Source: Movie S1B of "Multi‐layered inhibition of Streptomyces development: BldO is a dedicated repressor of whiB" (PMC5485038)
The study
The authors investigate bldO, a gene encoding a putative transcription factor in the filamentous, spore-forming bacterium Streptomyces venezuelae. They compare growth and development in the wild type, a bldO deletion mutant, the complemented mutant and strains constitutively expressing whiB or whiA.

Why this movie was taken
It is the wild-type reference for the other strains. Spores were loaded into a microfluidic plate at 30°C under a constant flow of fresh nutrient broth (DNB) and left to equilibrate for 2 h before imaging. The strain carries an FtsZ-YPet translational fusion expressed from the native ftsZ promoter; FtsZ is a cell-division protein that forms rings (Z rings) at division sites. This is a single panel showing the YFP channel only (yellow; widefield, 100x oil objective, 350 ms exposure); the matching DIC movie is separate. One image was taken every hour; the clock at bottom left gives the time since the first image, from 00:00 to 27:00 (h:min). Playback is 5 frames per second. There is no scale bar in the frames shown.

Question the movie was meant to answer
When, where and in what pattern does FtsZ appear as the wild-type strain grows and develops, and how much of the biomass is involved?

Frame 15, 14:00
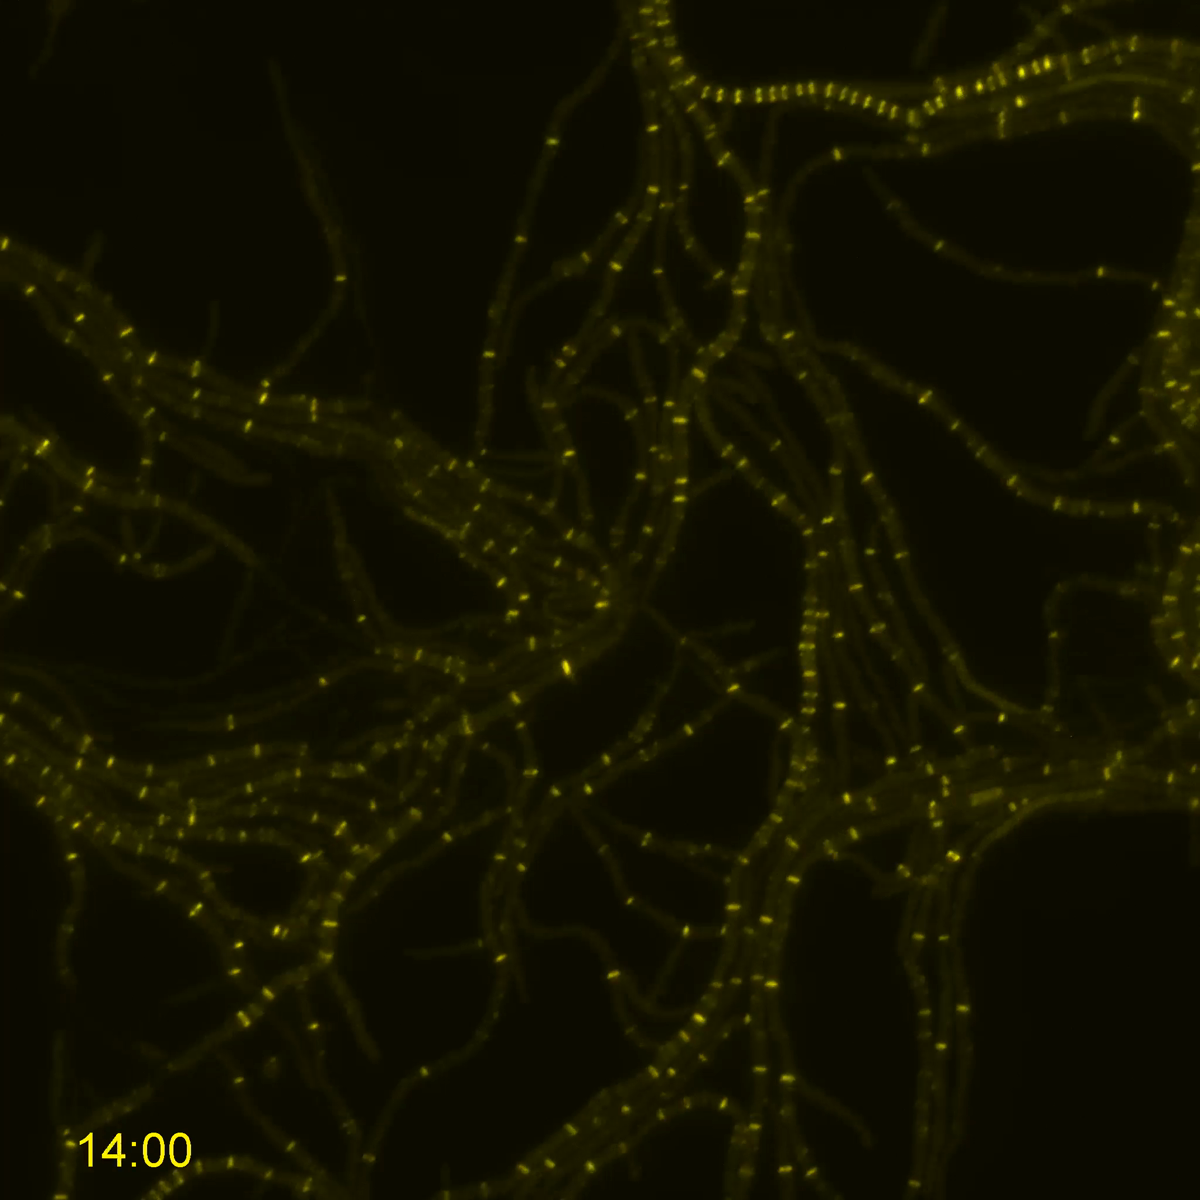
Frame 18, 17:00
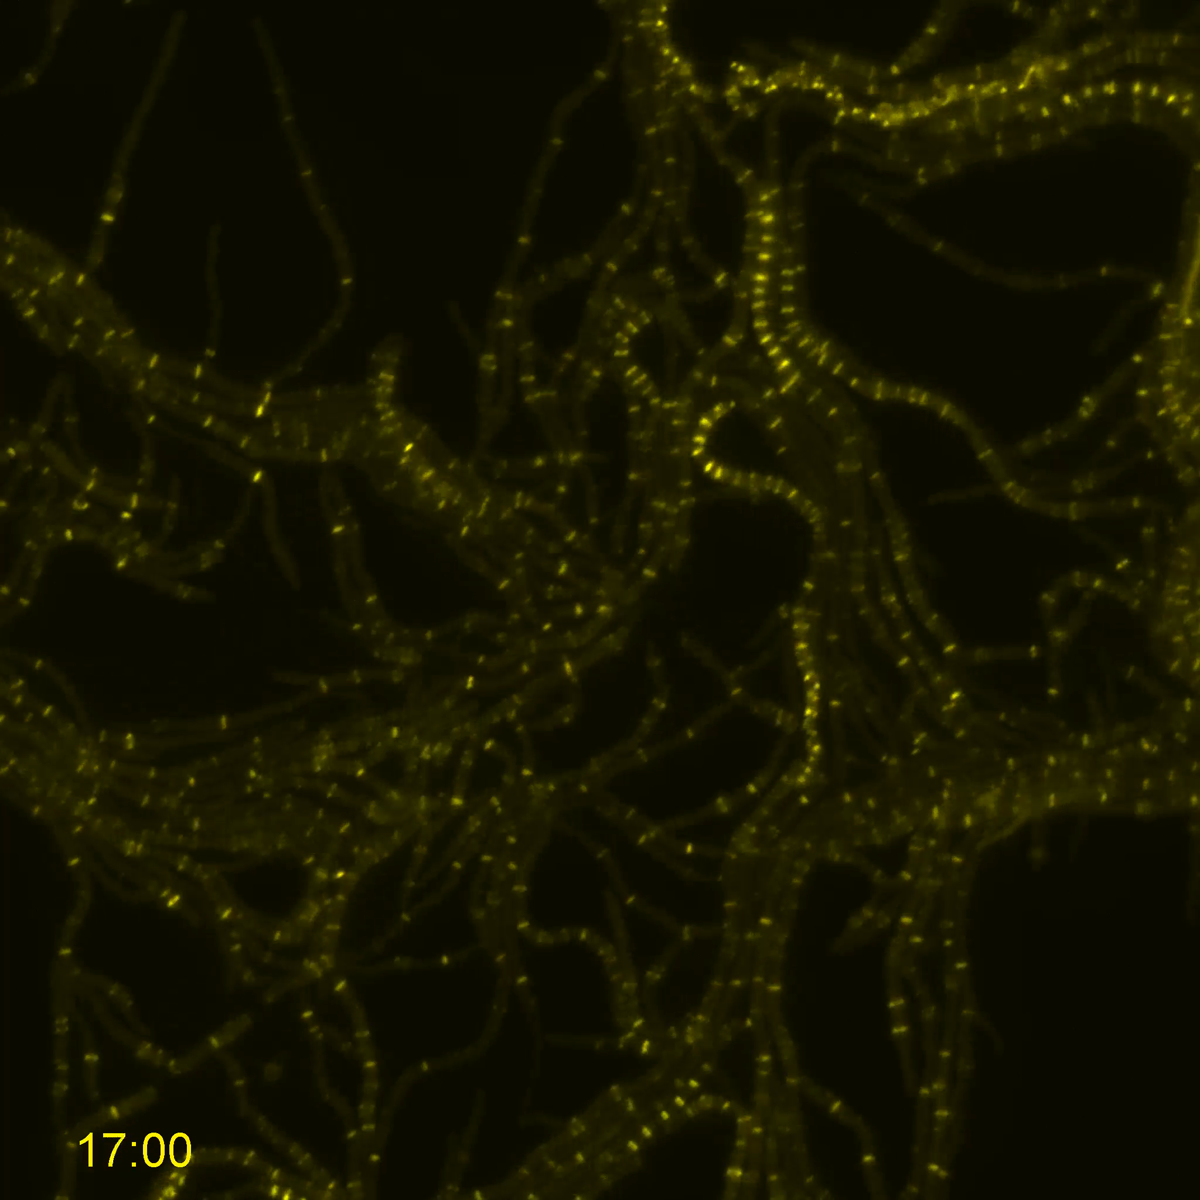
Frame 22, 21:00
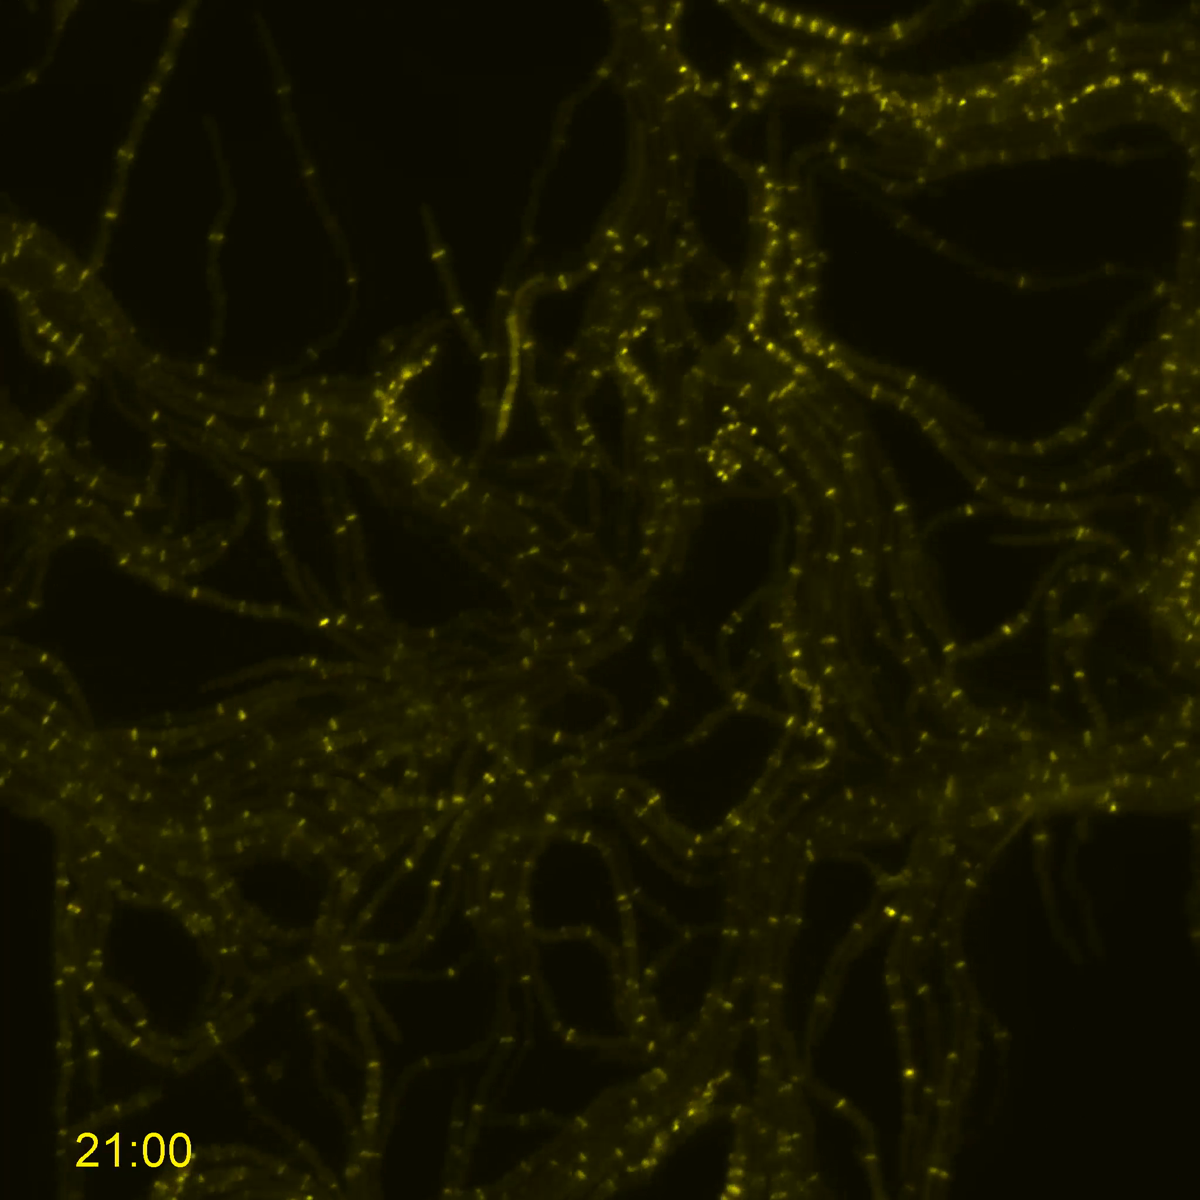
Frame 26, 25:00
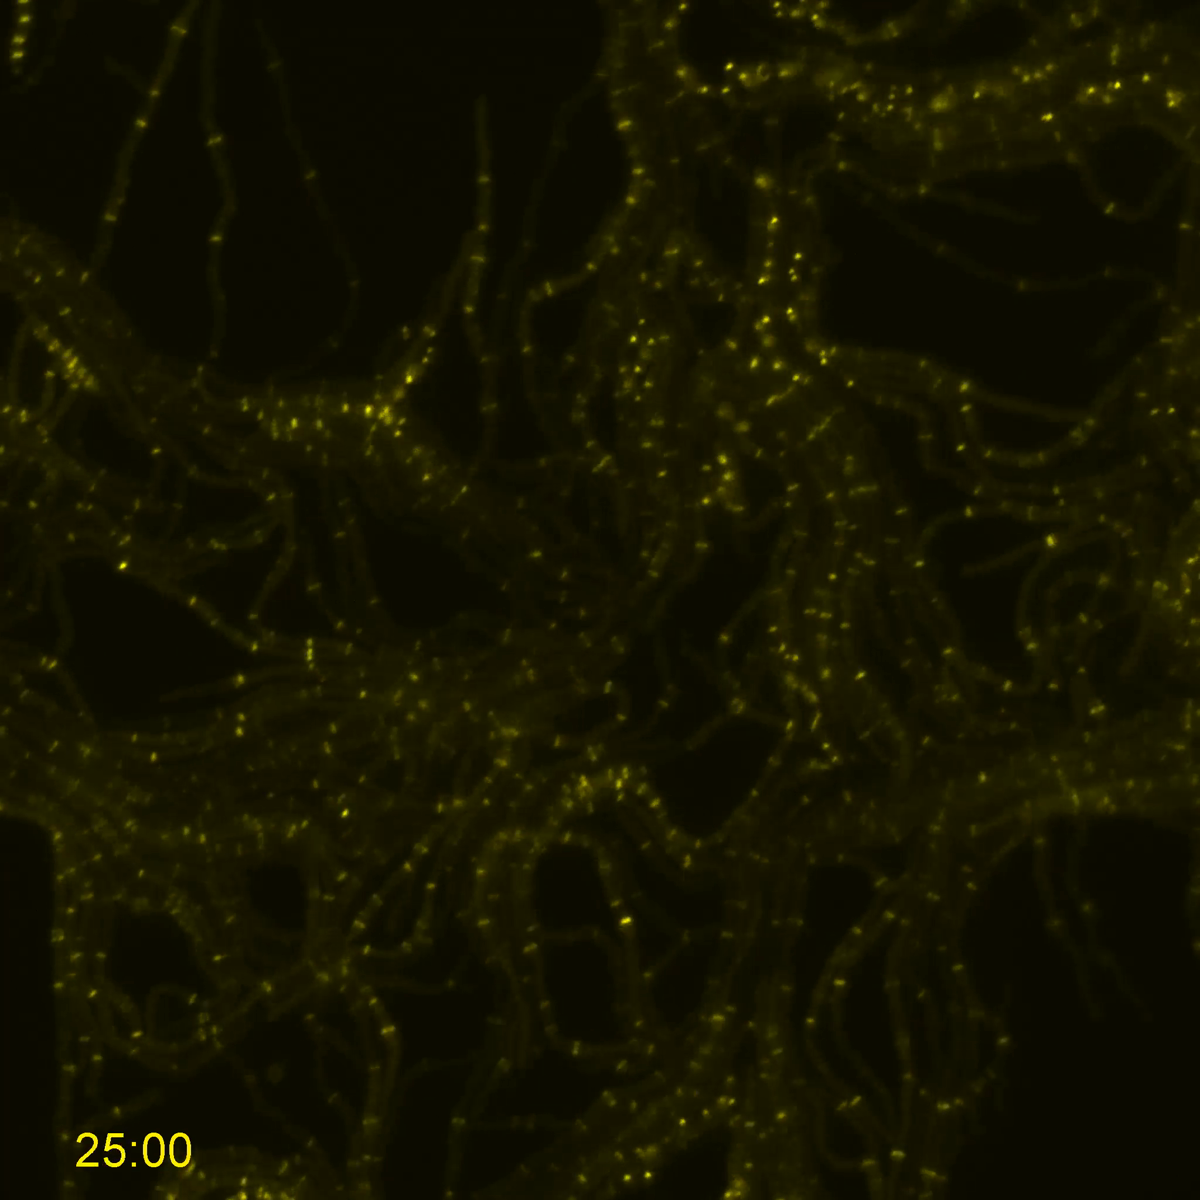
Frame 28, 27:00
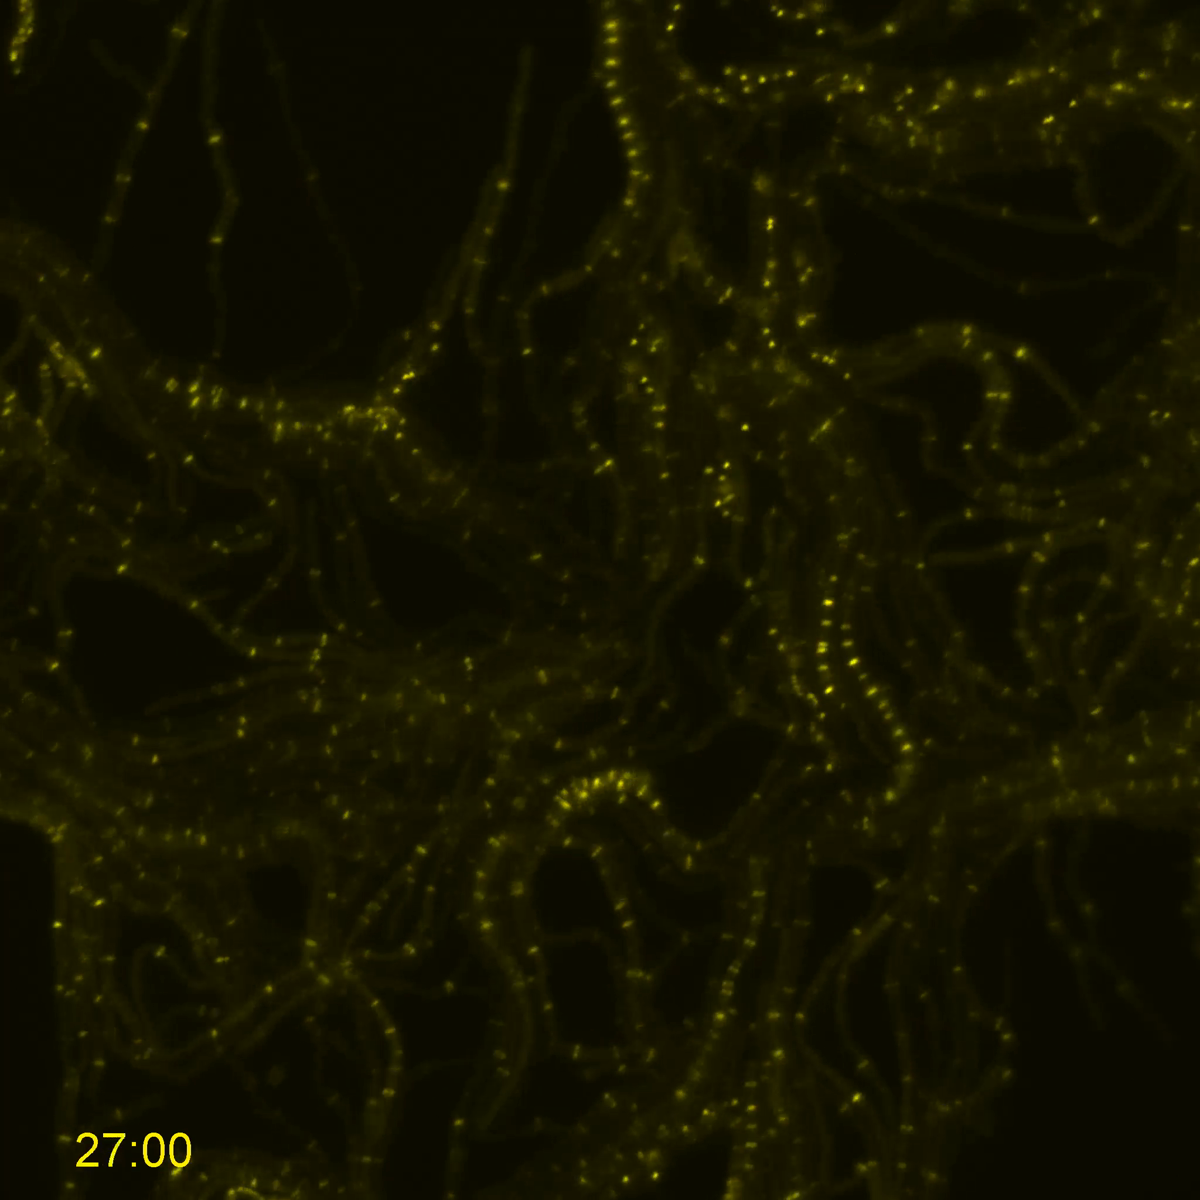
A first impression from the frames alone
A hypha that started a sporulation ladder loses its rings to an even glow, starting at one end, then goes dark. Seen: a close-spaced ladder is present at 18:00-19:00. At 20:00 the upper end glows evenly while the lower end still has rings. At 21:00-22:00 nearly the whole hypha glows evenly, and by 23:00 the bright hypha is gone. The notes record a thin DIC ghost left in place. Established: FtsZ polymers need GTP, and membrane attachment of the division machinery depends on cell state. Inference: rings disassembled while the envelope still held the protein, for about 1-3 h, before contents were lost. That order suggests energy collapse, a division inhibitor, phage or a toxin, rather than sudden mechanical rupture. The progression from one end suggests a spreading signal or damage front. An abort after commitment to sporulation is not anticipated in the background.

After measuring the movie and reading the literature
A doomed spore chain loses its division rings
In one wild-type Streptomyces filament that had laid out a row of division rings to make spores, the filament shrank, its rings mostly spread into an even glow while the ring protein stayed inside, the glow barely changed for an hour, and then the filament emptied.

A sporulating Streptomyces hypha normally lays down a ladder of FtsZ rings, constricts at each and becomes a chain of spores. One free-hanging wild-type hypha does not finish. Two strong rings are present at 18:00 and seven rungs at 19:00. At 20:00 the upper end is even, with five compact, brighter rungs below. At 21:00 and 22:00 the compartment glows almost evenly, though five weak bumps persist. At 23:00 it is dark.

The paired DIC movie shows death, not refocusing. The tip retracts and the hypha narrows at 20:00, and it is a pale ghost at 23:00; DIC contrast falls from 54.8 to 40.5 at 20:00, is 42.2 and 38.6 in the next two frames, and 29.8 at 23:00. No spores form there. YFP signal is 52.3k with the full ladder, 73.5k when partly even, 75.5k and 75.4k with glow, then 8.9k. So signal is steady only from 20:00; the earlier 41% rise means pure redistribution is not proven. Between 21:00 and 22:00 the hypha's image correlates at 0.983, against 0.789 for a nearby ladder, suggesting inactive contents (inference).

This weakens the first reader's causal order. Shrinkage and first ring loss share one hourly frame, so ring loss is not shown to precede envelope damage. Retained protein argues only against immediate rupture. Energy collapse, phage, toxin and physical damage are untested.

The complete sequence was seen in 1 hypha, and in 0 of 3 other FtsZ movies opened. One hypha in the whiB-overexpression movie shows the first part: 13 detected rungs at 17:40, then 12, 10, 8 and 7 in 20-min steps. Loss is mainly from the tip but not strictly ordered, and its total signal was still rising until 18:00. That movie ends before the outcome and its DIC was not seen, so normal post-septation disassembly remains a serious rival. The ordinary ladders viewed end as dots or bead-like spores.

Source passages, Figure 3 (last still 19 h) and the supplement text show no such event. The nearest opened paper reports wild-type ring disassembly after about 2 h and frequent lysis in sepX mutants; developmental cell death in Streptomyces is also known. Two likely relevant papers could not be opened. I judge this an ordinary hyphal death caught in an unusually readable state: a new case of a known kind. Minute-scale imaging with potential and permeability dyes would test whether ring loss comes first.

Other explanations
1. Normal end of sporulation: rings constrict, then disassemble after about 2 h as published. Main event 5%: for, rings are brightest before loss; against, DIC shows a shrunken ghost and no spores. S6B hypha about 40%: its DIC was not seen; against, the ordinary ladders I viewed end as dots or bead-like spores, not a smooth tube.
2. Focus change or displacement: 3%. For, the 41% signal rise at 20:00 could include a focus change. Against, DIC follows the same object, and neighbours stay sharp in the same frames.
3. A different overlapping hypha supplies the glow: 3%. Against, path, tip and residual bumps match the old ladder.
4. Autofluorescence of a dying cell: 4%. For, the added signal at 20:00. Against, signal then stays flat while rungs vanish. Colour is a display lookup table, so there is no spectral test.
5. Repeated or spliced frame: under 1%.
6. Cause of death (phage or prophage, contractile injection system, shear or osmotic damage, depolarisation): untested and not separable here. Shrinkage at 20:00 slightly favours envelope or turgor damage (inference).

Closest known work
Nearest opened: PMC8748795 (SepX, 2022; passages). Same: S. venezuelae, FtsZ-YPet time-lapse and kymographs; wild-type rings mature, constrict and disassemble after about 2 h; frequent cell lysis in the sepX mutant, lysed hyphae in sepX dynB. Differs: passages seen do not describe a wild-type ladder turning to retained glow and then emptying. That order, in one hypha, is what is left as new.
PMC2625393 (2009; passages): dispersed FtsZ in sporogenic hyphae, but before ladders form; also states that part of the vegetative mycelium lyses.
PMC10020575 (S. coelicolor contractile injection system, developmental cell death; passages): known kind of death; nothing returned on FtsZ.
PMC11302927 (prophage Samy) and PMC10117723 (phage and Streptomyces development): search results only, not opened.
Leads not tested: Schlimpert et al. 2017 (DynA/DynB stabilise Z-rings; not found, a check, and a guessed id was not in the collection); Casu et al. 2023 (PMC10060406; not available); Strahl and Hamoen 2010 on membrane potential (from memory; search did not return it). Any could contain similar cases.

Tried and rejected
Rejected: drift, saturation, duplicate frame; refocus and overlapping hypha as unlikely. A search for evenly bright straight segments ranked the main event first and second in its own movie but did not list the curved S6B hypha, found by eye; it failed as a recall test and gives no frequency. Other candidates in S3B, S7B and S6B looked like crowding, blur, young unladdered hyphae or spore chains. Some S7B ladders blur in bright clumps and cannot be judged. One movie slot went on S3A, so S6A (the DIC needed for the S6B hypha) and the bldO mutant were not seen. Claims dropped or narrowed on checking: that signal is conserved from the full ladder (it rose 41% first), that ring loss was complete, and that rungs go strictly one after another.

